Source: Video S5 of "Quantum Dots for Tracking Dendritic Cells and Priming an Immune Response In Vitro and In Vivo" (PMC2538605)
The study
The authors feed fluorescent quantum dots (QDs) to mouse dendritic cells, film their uptake and the motion of the vesicles that hold them, and test QDs as labels and antigen carriers in culture and in mice.

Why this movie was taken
It is one of a set testing drugs that act on the cytoskeleton. Living dendritic cells grown from mouse bone marrow were allowed to take up QDs for 30 min at 37°C, then treated with 1 µM cytochalasin D, which disrupts actin filaments, during imaging. Red is QD fluorescence and marks QD-containing vesicles; no other structure is labelled. Single panel, two-photon microscopy. The printed clock runs from 00:00 to 06:51, most likely minutes:seconds (about 2 s per frame). The moment the drug was added is neither stated nor marked in the first and last frames, so it is unsure whether any frames precede it. No scale bar; the methods give 12 pixels per µm for vesicle motion, but it is unsure whether this file keeps that scale.

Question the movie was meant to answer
Does cytochalasin D change how QD-containing vesicles move inside dendritic cells, and if so, how?

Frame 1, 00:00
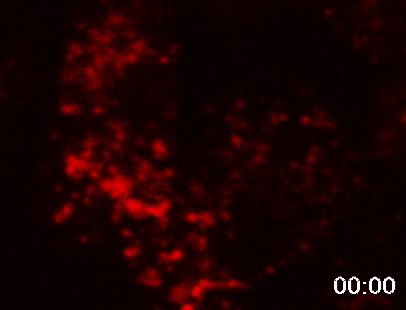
Dendritic cells sample their surroundings by endocytosis and macropinocytosis, and here they have already packed quantum dots into many vesicles after 30 minutes of feeding. The QD signal gathers in separate spots and larger clumps rather than filling the cytoplasm, as expected for cargo held inside membranes. The brightest clumps probably are crowded endosomes or large fused ones carrying more QDs, while dim spots carry fewer or lie out of focus. Vesicle-poor gaps may be nuclei or spaces between cells; with no membrane or nuclear label, I cannot say how many cells share the field. The row of small spots trailing from the bright lower cluster could follow a cell margin or process.

In other cells, dynein and kinesin carry endosomes over long distances along microtubules, while actin drives uptake at the cortex, supports short myosin-driven steps, and can also tether or obstruct vesicles. Cytochalasin D caps the growing ends of actin filaments, so the network gradually fails. Because uptake came first, the experiment mainly asks how much the movement of vesicles already inside depends on actin: they might slow, wander more freely, or shift as the cortex contracts and collapses. This single frame gives positions but no motion, and whether the drug is already present is unknown.

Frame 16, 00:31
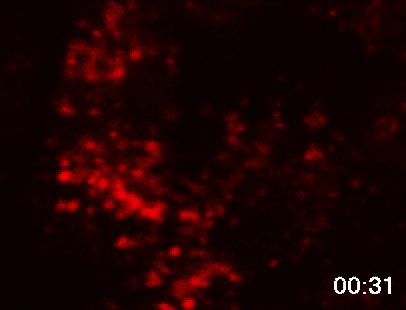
The QD vesicles are still actively moving, but mostly locally: the large clusters hold their places while their members shuffle within seconds. At the outer edge of the main cluster, a broad clump gives way to a compact bright spot by about 00:10, which then barely moves. Below it, an elongated signal at 00:04 is replaced by two round spots by 00:10; this could be neighbouring vesicles separating, a tubule dividing, or a vesicle smeared by moving during the scan. The upper group ends as a ring of vesicles around dark centres, perhaps skirting unlabelled organelles.

Short bursts mixed with pauses fit microtubule motors pulling against tethers and crowding, though actin-based steps or vesicles crossing the focal plane would look similar. The spots along the lower margin of the dimmer group shift along a shallow arc, which favours a cell edge over a process. Nothing yet resembles cortical collapse or arrest, so either the drug has not acted or this movement needs little intact actin.

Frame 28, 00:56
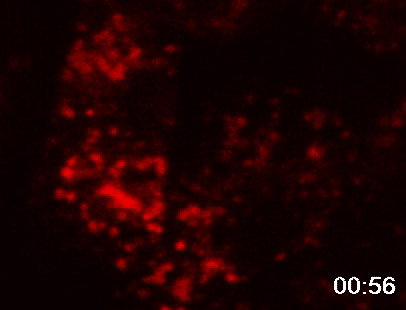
The dendritic cell is reorganising the interior of its main vesicle cluster, not just shuffling neighbours. From about 00:39, the QD vesicles in its broad oblique band draw into a compact bar, while vesicle-poor spaces open on both sides. By 00:56 vesicles partly rim these spaces, including an arc of spots along the lower side that was largely absent at 00:31. Large unlabelled organelles, perhaps vacuoles, may be swelling or moving into the plane and displacing the vesicles. Motors gathering vesicles along a shared microtubule track, or local tilting of the cell through the focal plane, would look similar. The dimmer groups largely keep their positions, which argues against a focus shift of the whole field.

In the upper group, the dark centres fill in by 00:47, so that ring was a passing arrangement. Vesicles clearly remain mobile; loosening actin could ease this rearrangement, but without a known drug time or an untreated comparison, that is only a guess.

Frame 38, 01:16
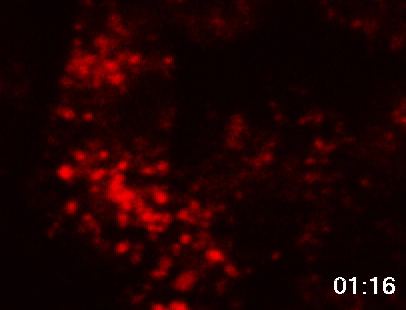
The dendritic cell is undoing the arrangement it had just built: the compact QD bar in its main cluster holds until about 01:02, then loosens and lengthens into a knobbly chain joining vesicles above and below by 01:16. A file of vesicles also appears beneath the bar, and the lower space loses its clear rim. The upper space keeps only a broken border of separate spots. This weakens my suggestion of swelling vacuoles, though ones moving out of the plane remain possible. The bar more likely was a temporary crowd of vesicles than one fused compartment.

Mobility differs from vesicle to vesicle. The bright outer spot stays put, probably tethered or confined, while a short string of spots extends below the upper group around 01:02 and is gone by 01:16, having retreated or left focus. Such brief excursions fit microtubule motors working against restraint. Vesicle traffic has not arrested, and the groups show no collective inward collapse, so a cytochalasin effect still cannot be identified.

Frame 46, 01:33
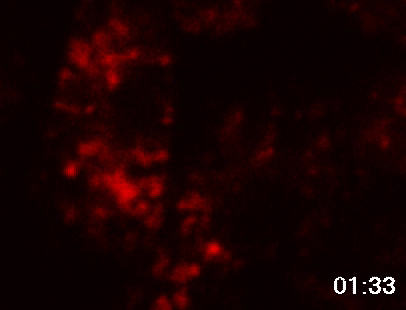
Up to 01:31 the dendritic cells keep shuffling QD vesicles locally. The core of the main cluster persists while the lower end of its chain narrows into a short tail, and a broad clump near the bottom of the field resolves into smaller spots by 01:23. Vesicles still move within seconds around a slower, crowded core, as expected for motors working against tethers and crowding.

Between 01:31 and 01:33, vesicles in every group dim and blur together, and many small spots vanish. That is too abrupt and widespread for gradual actin loss, so a focus jump is likelier than vesicles emptying or dispersing. Adding the drug could have jolted the dish, making the earlier frames a baseline, but this is a guess. In the apparent new plane, vesicles more clearly border a dark oval between the upper group and main cluster; it is possibly a nucleus, which would place both groups in one cell.

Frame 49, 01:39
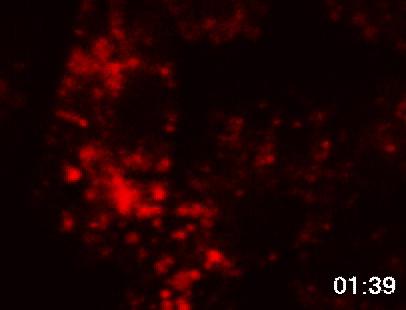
The dendritic cells still hold their QD cargo: separate vesicles reappear in every group within about 2 s and are sharp again by 01:39. This rules out emptying or dispersal and supports a brief focus disturbance. Most groups also shift the same way, the upper one somewhat farther than the bright outer spot. A moving dish explains most of this, so it is not evidence of cortical contraction, although drug addition remains a possible cause of the jolt.

Beyond that shared drift, vesicles below the main core regroup into a short bar by 01:37, and an elongated signal beside them resolves into two spots by 01:39. At the cell's outer side, a bowed QD-filled thread straightens into a thin rod with a brighter end. Its persistence suggests a tubular endosome or vesicles lined up on a track, perhaps pulled taut by motors. The dark oval keeps its vesicle border, consistent with a nucleus. Local traffic continues, with no arrest visible.

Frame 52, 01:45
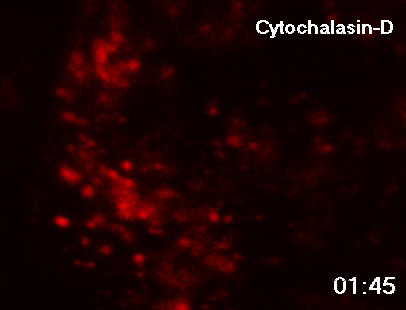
Until 01:43 the dendritic cells continue local traffic: the main QD core holds, vesicles below it regroup, and small spots line up beside the dark oval under the upper group. The thin rod at the cell's outer side separates into a short piece and a distinct spot, which fits either vesicles parting along a track or a tubule dividing.

The "Cytochalasin-D" caption appears at 01:45, probably marking drug addition. That makes the earlier frames most likely an untreated baseline, so their shuffling, pauses and brief excursions should not be read as drug resistance, and the 01:33 jolt probably preceded the drug.

Vesicles in every group change pattern within this single step, and those bordering the oval mostly fade, while the main core and upper group remain recognisable. Actin loss should not remodel all groups in 2 s, and the clock keeps its regular 2 s step, so it gives no sign of a pause that could hide a slower change. The cells probably moved out of focus while the drug was being added. Any drug effect must be judged from motion after this jump.

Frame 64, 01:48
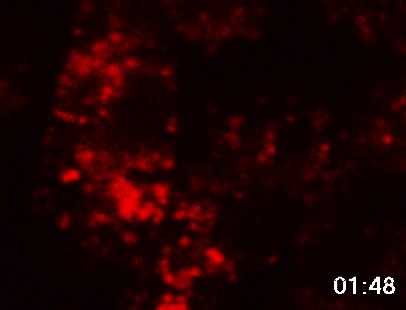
The dendritic cells return to the arrangement they had just before the caption, so nothing was lost or rebuilt in the step at 01:45. QD spots border the dark oval again along its far side and lower edge, the core regains the clump on its inner side, and the lower group its vesicles around a dark gap. The pattern at 01:48 matches that of 01:43 about as well as ordinary frames a few seconds apart match each other, whereas the 01:45 image matches neither. All groups changed and recovered together, including the distant dim ones, so the 01:45 image shows a brief move out of focus and not mass transport, fusion or emptying. The caption image is also held still, so no further vesicle movement was shown while it stood.

The oval stays unlabelled throughout, which still fits a nucleus, and one bright outer vesicle keeps its place. Three seconds is probably too short for cytochalasin D to dismantle an actin network, so this step cannot show a drug effect. It does show that the vesicles enter the drug period in nearly their baseline layout.

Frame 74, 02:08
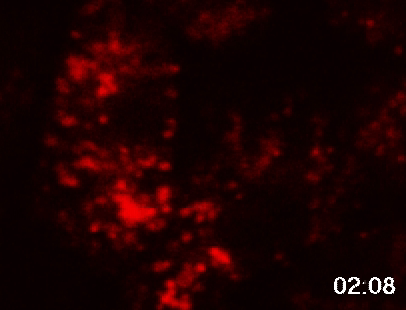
About 20 s after the drug caption, the dendritic cell is still moving its QD vesicles, and changes now build gradually from frame to frame, so this stretch is a fairer early test than the disturbed steps before it. The main core's oblique band thins at its oval-facing end while its bulk stays bright, and by 02:08 small vesicles fill much of the slit between the core and the row beside the oval. In the lower group, the arc around the dark gap breaks up by 01:58.

The bright outer vesicle, steady until about 01:54, stretches and dims by 02:02. It could be a cluster separating, a vesicle released from an actin tether, or one tilting out of focus; one case cannot identify a drug effect. The nearby rod also gives way to separate spots.

The oval's vesicle border and the cell's broad layout persist, with neither arrest nor cortical collapse. Probably enough actin remains, or microtubule motors are sustaining the traffic.

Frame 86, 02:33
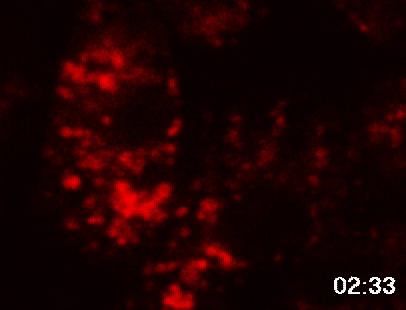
The dendritic cell is gathering QD vesicles into its main cluster, which then largely holds its shape. The clump beside the core, separate at 02:08, joins it by about 02:17, and the resulting V-shaped mass persists from 02:21 to 02:33. Vesicles are probably crowding together, by motor transport or loss of actin spacing; membrane fusion cannot be resolved here.

A dark cleft is meanwhile clearing between this cluster and the lower group. It now curves around the cell's lower side, so the lower group probably belongs to a neighbouring dendritic cell whose own dark, probably nuclear, region lies beside it. The upper group is also sinking slowly toward the oval, a drift that began before the caption. The cell is therefore starting to change shape, which weakened cortical actin could allow, although the earlier start of the drift leaves ordinary movement or a slow focus change open.

The outer vesicle I suspected might have been released from a tether becomes compact and bright again by 02:17, then stays nearly still. A brief tilt or regrouping now explains it better than release. The steadier core could hint at slowing about 50 s after the caption, but smaller vesicles still shift and clusters also paused in the probable baseline.

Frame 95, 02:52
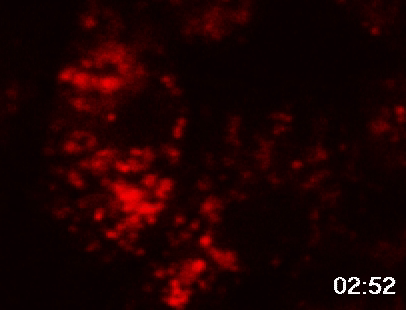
The dendritic cell is rounding up while it loosens the QD cluster it had just gathered. Its flank facing the neighbour, nearly straight at the time of the caption, bulges outward around the oval between 02:33 and 02:52, and its upper shoulder draws in, leaving an egg-shaped outline with a clear cleft beside it. The bulge is roughly 1 µm if the study's 12 pixels per µm applies. The rim vesicles bend with this flank, so they ride in a thin layer between the probable nucleus and the cell edge. Losing cortical tension or adhesion to actin disruption could produce this about a minute after the caption; spontaneous movement or a slow change of focal plane could mimic it, and no untreated cell is shown. The vesicle-covered area does not shrink, so this is a change of shape and not inward collapse.

The V-shaped mass begins to break up by 02:39, and by 02:52 an oblique core remains with distinct spots beside it. The steadier core was thus a pause, and crowded, separate vesicles explain it better than one fused compartment. The bright outer vesicle dims by 02:39 and gives way to a close pair by 02:44, probably a small cluster coming apart, although tilting out of focus remains possible. Local traffic continues, as microtubule motors could sustain.

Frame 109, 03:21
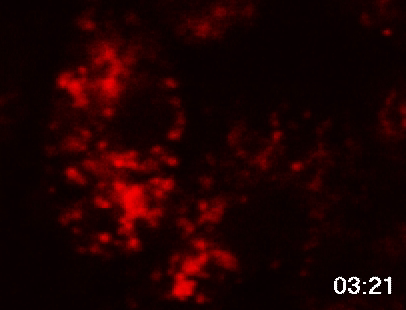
The dendritic cell is regrouping its QD vesicles again, pulling the oblique core into a rounder mass by 03:02-03:06. From about 03:11 this mass sends a beaded tail toward the cell's lower margin, while a vesicle-poor space opens beside the tail. Similar spaces opened in the probable baseline, so this one need not be a drug effect. The tail probably is vesicles lining up along a microtubule track, though collapsing actin could also herd them together.

The upper group's nearly continuous row separates into two clumps by 03:02, which remain distinct through 03:21; the loose ring on the outer side breaks up too. Vesicles on the far side of the oval stay in a curved file while shifting along or within it, as expected if the nucleus confines them to a thin rim of cytoplasm.

About 95 s after the caption, tracked vesicles in this cell still move, but their mean squared displacement over 10 s is about a third below baseline, while the neighbouring cell shows no such fall. That could mean modest slowing. It is weak evidence, because the drop was already there in the first 30 s after the focus disturbance and only one cell shows it. There is no arrest, and the cell keeps its rounded outline.

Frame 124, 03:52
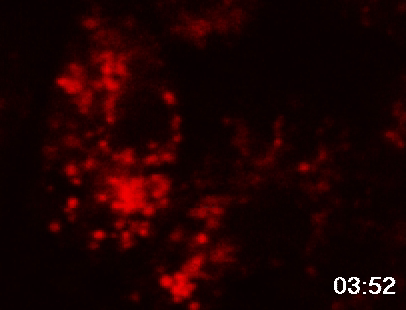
The dendritic cell is still rearranging its QD vesicles about two minutes after the drug caption, but mostly gradually and without arrest. The tail below the core breaks up and re-forms, ending as separate small vesicles by 03:52 while the core broadens. This supports a temporary file of vesicles over a tubule. Beside the core, a clump opens into a small ring by 03:38 that lasts through 03:52, perhaps vesicles around an unlabelled organelle.

A bright vesicle on the oval's far side appears to creep steadily along its rim toward the core. Spots also line the near side by 03:42-03:46, so the oval is almost encircled, strengthening the nucleus reading. The lower group's arched arm fades as its vesicles form a straighter chain, and a vesicle near the outer margin separates from its neighbours.

Such slow, directed movement fits microtubule motors working in crowded cytoplasm. Weakened actin may ease the separation, but the baseline showed similar events. Vesicles remain near the margin, arguing against cortical collapse.

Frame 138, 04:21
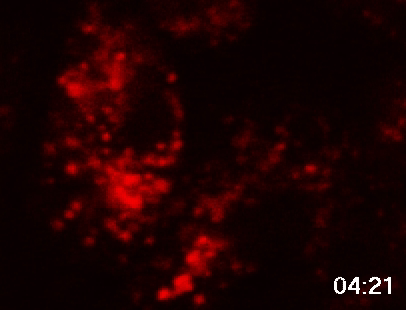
Just over two and a half minutes after the drug caption, the dendritic cell still moves its QD vesicles, now visibly in both directions along the oval's rim. The bright spot on the far side elongates at 03:56 and resolves into two by 04:03. Later its upper member sits farther from the core, opposite to the creep I described before, while spots nearer the core persist. In other cells, opposing dynein and kinesin movements give such two-way traffic, so a still-working microtubule system is a reasonable guess.

The small ring beside the core fills in from about 04:07, so it was probably a passing vesicle arrangement and not a lasting organelle border. The core tightens into an oblique, lobed mass, vesicles near the outer margin line up in a short file, and the lower chain parts into two clumps by 04:21.

Weakened actin could ease these separations, but the probable baseline showed similar ones. Neither arrest nor inward collapse is visible.

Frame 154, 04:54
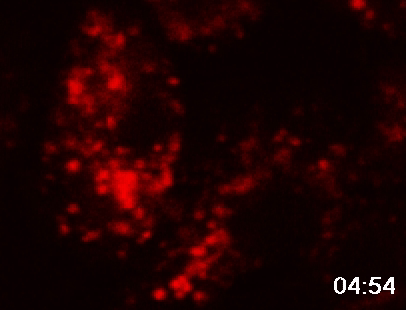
About three minutes after the drug caption, the dendritic cell can still move vesicles over more than a jostle. A vesicle in the file near the outer margin appears to leave its neighbours by 04:27 and approach the core in small steps, pausing around 04:38-04:44 and reaching the core's outer side by 04:54. If this is one vesicle throughout, stop-and-go inward travel fits dynein on microtubules, though neither is labelled. Another spot between this file and the core stays nearly still, so mobility remains uneven.

The core extends a blunt lower tip by 04:48, then condenses into an upright mass with separate vesicles beside it. Along the oval's lower edge, the horizontal row gives way to a chain reaching the core's inner clump, while the far rim thins to isolated spots. The lower group stretches from clumps into an open chain.

Weakened actin could permit this spreading, but the baseline showed similar rearrangements. One vesicle moving inward is not cortical collapse, and others remain near the margin.

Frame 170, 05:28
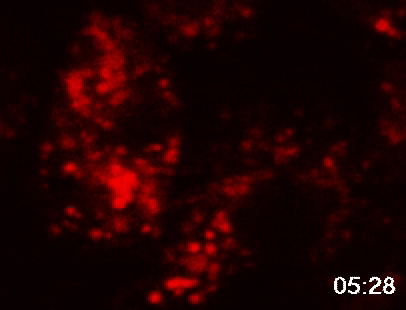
About 3 min 40 s after the drug caption, the dendritic cell still mixes local crowding with sustained vesicle movement. The core briefly broadens at 05:01, absorbing the outer clump where the apparent inbound vesicle had arrived, so that vesicle can no longer be followed. By 05:17 it narrows into an upright, lobed mass that lasts. The inner clump loses its link to the oval's rim and shifts toward the lower margin, while the upper group's inner clump spreads into an oblique band and the lower chain resolves into round vesicles.

A bright pair in a distant group drifts steadily in one direction while most groups stay put, so the dish is not simply moving. The two vesicles probably share a track, or ride on a moving part of their cell.

Two vesicles on the oval's far rim also edge inward, perhaps from slight retraction or nuclear reshaping, but the rod farther along barely moves. That falls short of cortical collapse, and traffic has not arrested.

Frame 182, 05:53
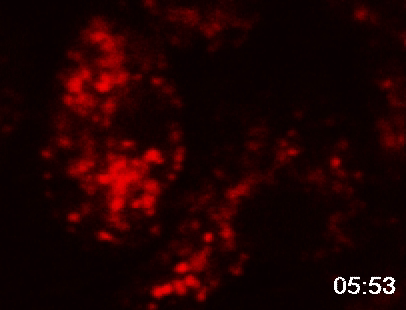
About four minutes after the drug caption, the dendritic cell loosens its QD core again. The core broadens while holding a solid stem until about 05:44, then opens into connected lobes by 05:53, again favouring crowded vesicles over one fused compartment. A bright clump gathers on its oval-facing side by 05:49, while the compact far-rim clump stretches and resolves into beads. The rim file still reaches as far out as before, which weakens my suggestion of retraction.

In the lower group, one round vesicle creeps steadily toward the group's lower end while a close neighbour barely moves. This fits independent, probably motor-driven transport with uneven tethering, though flow of weakened cytoplasm could contribute.

The distant bright pair keeps its course and reaches the field edge by 05:49, as another spot enters along a similar path. A shared track or a moving cell part could carry both.

Directed movement therefore persists under the drug, without arrest or cortical collapse, but a subtle change in speed would need tracking.

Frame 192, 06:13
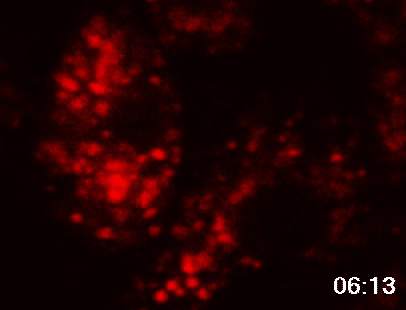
About four and a half minutes after the drug caption, the dendritic cell is still reshaping its QD clusters in steps of a few seconds. The open lobes of the core draw together into a compact, bright mass by 06:13. The clump on its oval-facing side stretches toward the core from about 06:03, forms a short arm, then resolves into a bright vesicle and a smaller bead. The lower end of the far-rim file bends toward the inner clump, leaving a vesicle-poor gap between them. Vesicles following curved tracks around the nucleus could produce this, as could a softened cytoplasm settling.

A bright upper-group vesicle edges toward the outer margin, and QD signal builds below it. This is not only vesicle transport: the main cell's contents and outer edge are creeping together away from the neighbour, which stays in place, so the dish is not moving. The cell may be shifting or spreading on that side, which argues against cortical collapse. In the lower group, the bar separates into round vesicles.

The spot that entered the distant cell region keeps drifting along the earlier pair's course while blurring, consistent with a shared track or moving cell part. Actin disruption has not stopped traffic, though similar regrouping preceded the caption.

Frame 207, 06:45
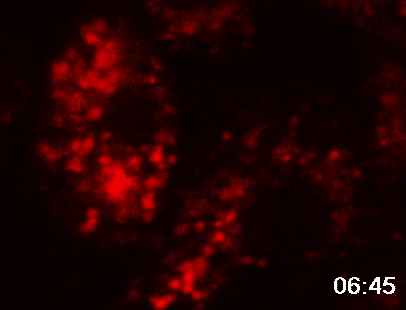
Five minutes after the drug caption, the dendritic cell is still joining and parting its QD vesicles. A bridge links the core to the inner clump at 06:20, then breaks by 06:28, leaving a rounded core that mostly holds its place. The brief link again favours crowded vesicles over stable fusion.

The clearest change is at the cell's lower margin, where two well-separated vesicles line up by 06:34 and form a short rod by 06:40. The spot farther along fades there as the inner clump's chain extends nearby. Motors could be drawing vesicles along a shared track, though tilt out of focus would look similar. This margin has been moving slowly toward the nucleus, but the core has moved with it, so the gap between core and margin has hardly closed. That fits a drift of the cell's whole lower half better than vesicles being gathered onto the core. The outer margin and the oval's rim stay populated, so this is not general collapse.

The lower group's round vesicles gather into a branched cluster, then a beaded chain connects it to the clumps above. Traffic clearly persists under cytochalasin D, and tracked vesicles in the main cell again spread about as far over 10 s as in the probable baseline.

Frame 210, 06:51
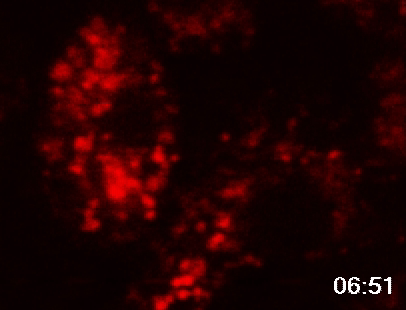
Until the end of the movie, about five minutes after the drug caption, the dendritic cell keeps rearranging its QD vesicles. Its rounded core lengthens and regains an arm toward the inner clump by 06:49, so contact between them is intermittent. The short rod at the lower margin bends and loosens into beads, with its lower end still at the margin. That favours a brief line of vesicles. A round spot beside the oval stretches into a pair along its rim, and the chain linking the lower group to the clumps above breaks.

Microtubule motors probably sustain this traffic, with weakened actin perhaps loosening restraints. Cytochalasin D therefore causes no visible arrest or collapse within this window. The probable baseline showed similar joining and parting, and tracking finds only a small, passing fall in vesicle movement after the caption. The outline has changed more clearly: the cell ends as a smooth egg shape with a cleft beside its neighbour. Loss of cortical actin could explain that, but an actin label and a mock-treated cell are needed to say so.

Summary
Dendritic cells take up quantum dots by endocytosis and hold them in vesicles. In other cells, microtubule motors move such vesicles, while actin supports short steps or tethers them (PMC4071412). From 00:00 to 01:43, probably an untreated baseline, vesicles shuffled locally, paused and regrouped: a compact bar formed in the main cluster by 00:56 and loosened by 01:16. The abrupt changes at 01:33 and 01:45 hit all groups and were brief focus disturbances; by 01:48 the pattern of 01:43 had returned. The cytochalasin D caption stands on the 01:45 image. Afterwards the main cell changed shape: a cleft cleared between it and a neighbouring cell (02:08-02:52), its straight flank bulged around a dark oval, probably the nucleus, and it became egg-shaped without its vesicle-covered area shrinking. Traffic continued. The core gathered by 02:17, loosened by 02:52, condensed by 04:54, opened by 05:53 and re-formed by 06:13, behaving like a crowd of vesicles more than one fused compartment. Vesicles lined the oval, with apparent two-way movement along its rim (03:52-04:21), and one travelled toward the core in steps (04:27-04:54). Movement lasted to 06:51.

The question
The movie answers partly. Cytochalasin D did not stop QD vesicles within about five minutes of the caption: regroupings at 02:39-02:52, apparent directed travel at 04:27-04:54 and remodelling at 05:44-06:13 all show this. Measured on the main cell, the vesicle pattern keeps slightly more of itself over 6 s after the caption (correlation about 0.72-0.76 against 0.65-0.69 before). Tracked displacement dips, then returns to the baseline range by the end; the neighbouring cell shows no clear change. The rise appears at once after the focus disturbance, so it is weak evidence of slowing. The study's nocodazole movie, measured the same way, changes far more (about 0.62-0.68 to 0.86), so arrest would have been seen. Movement therefore probably does not need fully intact actin, and microtubules are the likely support. In HeLa cells with actin depolymerised by latrunculin B, endosomes also kept moving, but in random directions, while nocodazole nearly stopped them (PMC3098849). Whether direction changed here was not measured, and nothing confirms that actin was lost. A solvent control and an actin label are needed.

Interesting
1. The main core stays beside the probable nucleus while its outline and neighbours change (01:39, 02:52, 04:54, 06:51). It could be late endosomes gathered at the microtubule-organising centre. Persistence is clear; identity is a guess. Test with pericentrin and LAMP1 labels, and with nocodazole or dynein inhibition.

2. Close neighbours differ in mobility: around 05:28-05:53 one vesicle of the lower group, probably in the neighbouring cell, creeps while another barely moves. Tethering or different maturation stages could explain this. I am sure of the difference and unsure of the cause. Test by 3D tracking with Rab5 and Rab7 markers and labelled microtubules.

3. The main cell rounds up after the caption, mostly at 02:08-02:52, and from about 05:30 shifts slightly away from its still neighbour. Lost cortical tension or adhesion is an attractive cause, but the upper group was already sinking toward the nucleus before the caption, and a slow focus change could contribute. I am confident in the shape change and unsure of the cause. Test with membrane and actin labels, z-stacks, a solvent control and drug washout.

